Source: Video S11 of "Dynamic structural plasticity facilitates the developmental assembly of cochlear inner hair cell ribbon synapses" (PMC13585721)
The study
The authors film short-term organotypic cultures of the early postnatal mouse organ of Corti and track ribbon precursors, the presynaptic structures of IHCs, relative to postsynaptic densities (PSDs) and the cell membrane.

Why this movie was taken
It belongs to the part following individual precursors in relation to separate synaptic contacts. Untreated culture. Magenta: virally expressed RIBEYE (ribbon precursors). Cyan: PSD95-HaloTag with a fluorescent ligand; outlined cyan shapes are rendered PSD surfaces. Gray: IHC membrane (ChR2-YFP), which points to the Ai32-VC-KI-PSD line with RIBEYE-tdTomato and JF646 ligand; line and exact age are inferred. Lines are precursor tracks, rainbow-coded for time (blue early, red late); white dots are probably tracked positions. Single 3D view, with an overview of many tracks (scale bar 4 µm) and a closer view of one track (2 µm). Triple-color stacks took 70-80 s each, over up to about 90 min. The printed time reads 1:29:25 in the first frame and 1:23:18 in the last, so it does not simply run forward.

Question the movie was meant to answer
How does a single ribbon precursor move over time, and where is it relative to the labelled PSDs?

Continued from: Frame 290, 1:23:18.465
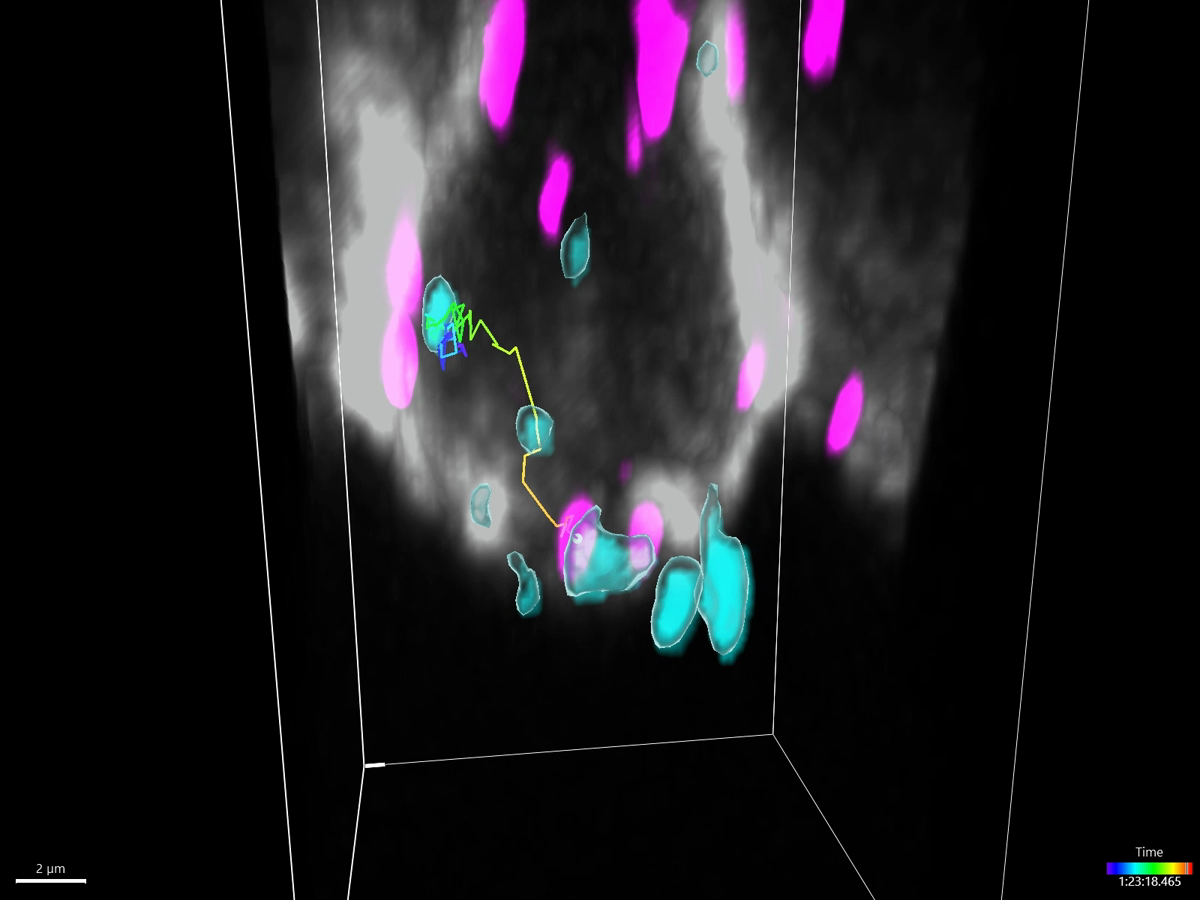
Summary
The inner hair cell distributes RIBEYE precursors among the cell interior, membrane and afferent contacts. Across about 90 minutes, most tracked paths are local and tangled, with occasional longer runs in both directions. One isolated precursor is already beside a flank PSD at 0:00 and stays within about 1.3 µm of its starting point until about 1:02, usually overlapping or abutting that PSD. Meanwhile it changes sides relative to the PSD outline, suggesting a loose tether, although tissue movement and changing PSD detection contribute. A neighbouring precursor separates from its PSD between about 0:27 and 0:31. The followed precursor leaves the flank PSD at about 1:03, hovers nearby, then descends roughly 5 µm between 1:07 and 1:16. Its fastest step covers about 2.1 µm between consecutive stacks, roughly 30 nm per second. It appears to merge with a small basal RIBEYE body by 1:15, overlaps a basal PSD from about 1:16 and is still there at 1:23. Other work implicates microtubules in precursor transport. Motor-driven travel between periods of tethering fits this path, but neither motors nor tethers are visible.

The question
The movie answers much of it. The precursor alternates between about an hour of local wandering and a directed relocation lasting some nine minutes, and it is associated in projection with two PSDs in succession. Successive stacks show it beside the flank PSD, then clear of it while PSD signal remains, then briefly against a PSD on the way down, and finally at a basal PSD. Proximity is therefore supported, but docking is not: this is a single viewpoint with axial blur, and PSD outlines change between stacks. Arrival at the flank precedes recording, steps within the 70-80 s between stacks are unseen, and basal retention was followed for only about seven minutes. One precursor cannot show how common this is.

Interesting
1. A PSD may persist without its precursor. PSD signal stayed at the flank for several minutes after the followed precursor separated at about 1:03, lay over its old site again at 1:23, and also remained after the neighbouring precursor left (0:27-0:31). Early contacts might exchange presynaptic material without dismantling. Moderate confidence; depth and PSD identity are uncertain. Measure 3D distances with a Bassoon or CaV1.3 marker, then reimage the same contacts by super-resolution.

2. Contact between precursors may have different outcomes. A large RIBEYE body abutted the followed precursor by 0:16-0:18 yet remained distinguishable, whereas the small basal body was no longer separate once the precursor reached it at about 1:15, and the precursor then looked larger. Fusion may depend on size, place or attachment. Low to moderate confidence because of blur and because apparent size varies between stacks. Photoconvert one precursor and look for transfer at higher resolution.

3. Two precursors may share one contact. From about 1:21 one PSD outline spans the arrived precursor and a resident RIBEYE body about 2 µm away, possibly an intermediate before fusion or pruning. Low to moderate confidence, since adjacent PSDs may have been segmented together. Label individual afferents sparsely and follow such pairs for longer, with and without microtubule disruption.

